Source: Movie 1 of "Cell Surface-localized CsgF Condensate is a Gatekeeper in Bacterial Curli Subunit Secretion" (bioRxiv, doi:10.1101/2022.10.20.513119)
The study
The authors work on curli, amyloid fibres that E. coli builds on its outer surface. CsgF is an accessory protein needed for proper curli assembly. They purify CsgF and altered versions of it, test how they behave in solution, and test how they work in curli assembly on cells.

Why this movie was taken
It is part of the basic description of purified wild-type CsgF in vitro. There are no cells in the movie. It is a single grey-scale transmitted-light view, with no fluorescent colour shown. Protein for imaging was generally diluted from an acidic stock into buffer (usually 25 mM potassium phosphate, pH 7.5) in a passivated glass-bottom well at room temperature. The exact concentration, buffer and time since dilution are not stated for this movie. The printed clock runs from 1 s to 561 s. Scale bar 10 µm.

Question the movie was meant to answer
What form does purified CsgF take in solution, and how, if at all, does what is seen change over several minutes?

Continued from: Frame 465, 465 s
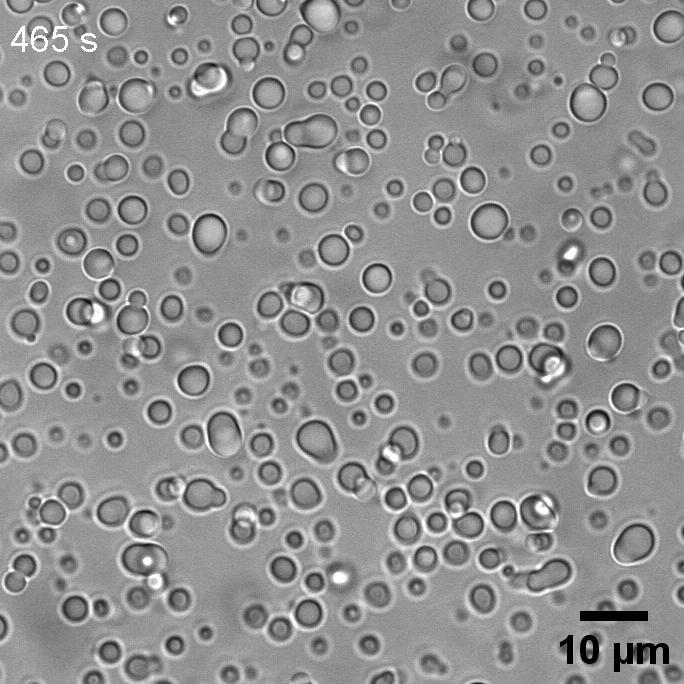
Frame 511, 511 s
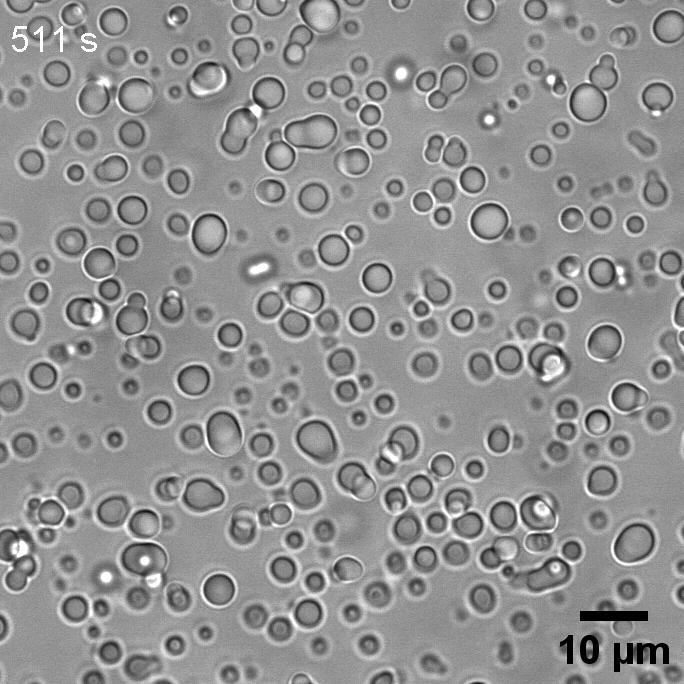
CsgF droplets still coalesce after eight minutes, and several small ones are now being drawn into larger neighbours. The bud on the large droplet at lower left has flowed in, leaving a teardrop. Small droplets attached to bigger ones at left of centre, near the top and at upper right have also lost their separating edge and become necks or points, and the small partner of the two that descended together near the upper centre is now only a bulge. A larger stacked pair left of the long-necked body shares a pin-shaped outline. The trio stacked near the top since about 269 s has drawn into one rounded mass. Higher internal (Laplace) pressure in small droplets probably drives protein into larger partners once a bridge opens. In contrast, the pear and long-necked body change little.

Sedimentation continues: a droplet about 4–5 µm across sharpens at lower left between about 473 and 488 s and lands without a partner, while a bulky bright cluster arrives at the left edge by about 496 s. A small arrival overlaps a disc nearby without clear merging. Isolated settled droplets keep their size and no fibres appear, so visible coarsening still comes from fusion.

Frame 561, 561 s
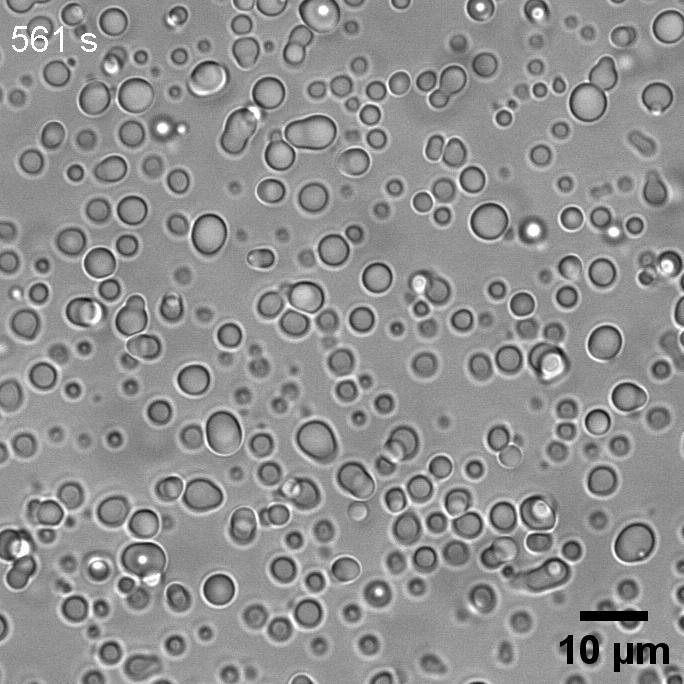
CsgF's condensed phase is still liquid at the end of the recording, and surface tension is finishing unions that opened earlier. The teardrop at lower left is now a plump egg, the pin-shaped body left of the long-necked one has filled its waist, a budded droplet at right of centre has become an egg, and the former trio near the top is a smooth oval. The small doublet near the upper centre has also rounded to an oval. The long-necked body shortens only slightly, consistent with slower relaxation in larger bodies.

Contacts still wait their own time: the large upper-right droplet has lain against its neighbour for the whole recording without joining, although that neighbour has absorbed its small bud into a pear. Sedimentation also continues. A suspended doublet lands intact left of centre by about 528 s, and a single droplet right of centre sharpens by 544 s.

Over nine minutes, isolated settled droplets have widened by roughly a tenth while their edges lost almost a third of their contrast, yet newcomers of equal size stay crisp. This fits slow flattening onto the glass, not growth, so visible coarsening comes from meeting and fusing. No fibres appear at this resolution, but nanoscale assemblies or partial ageing cannot be excluded.

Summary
CsgF, alone in buffer, forms a protein-rich phase of smooth droplets, mostly 1–5 µm across, within a dilute phase. No pore, membrane or partner is present, so self-association must suffice, probably through many weak contacts. The droplets were already there at 1 s. Denser than buffer, they sank onto the glass throughout, some meeting while suspended, so the layer became crowded by 561 s.

Contact did not guarantee fusion. One oval left its neighbour near 325 s, the touching pair near the top joined only after more than two minutes, and the upper-right pair never joined. Once a bridge opened, protein flowed slowly. The unequal pair below centre was joining by about 217 s and became a pear by 305 s and a blunt oval by 561 s. Droplets perched on others also sank into them, and a trio near the top became one body. Small doublets needed about two minutes to become nearly round; larger unions were still oval at the end. Isolated settled droplets flattened slightly, and no fibres appeared.

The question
Purified CsgF takes the form of viscous liquid droplets, and over nine minutes they settle, meet, fuse and round up. The movie answers this clearly at micrometre scale. The 1 s frame shows the droplets and the heart-shaped body, which had lost its cleft by 173 s. The 173, 217, 305, 413 and 561 s frames follow the unequal pair from contact to oval, and those from 305 s show the long neck thickening.

It answers only partly how the material changes. It does not show droplets nucleating, exclude ageing or nanoscale fibres, or give protein concentration and exchange. Nor does it show that CsgF condenses on cells.

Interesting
1. *Waits before fusion vary from under a minute to longer than the movie.* Slow film drainage, surface charge or a skin could set them. I am confident of the spread, not its cause; a two-lobed outline alone does not prove an unopened contact. Varying salt and pH, or pressing droplets together with optical tweezers, would separate these.

2. *Larger unions relax more slowly.* Three bodies of 1.4–1.9 µm radius relaxed in about 65–145 s, or roughly 50–75 s per micrometre, while bodies of about 3 µm took 480–760 s, slower than size alone predicts. This suggests a high viscosity-to-surface-tension ratio, with shape, glass drag or wetting slowing the largest. I am moderately sure. Timing suspended fusions of fresh and aged droplets, plus FRAP, would test it and reveal hardening.

3. *Settled droplets fade and widen without clear growth.* Over nine minutes their edges lost almost a third of their contrast and their outlines widened by about a tenth, while newcomers stayed crisp. Wetting of the glass, common for low-tension condensates (PMC10586374), is the likeliest cause; slow swelling is possible. Side-view imaging or a more repellent coating would decide, and mixing droplets with two fluorescent labels would measure exchange.

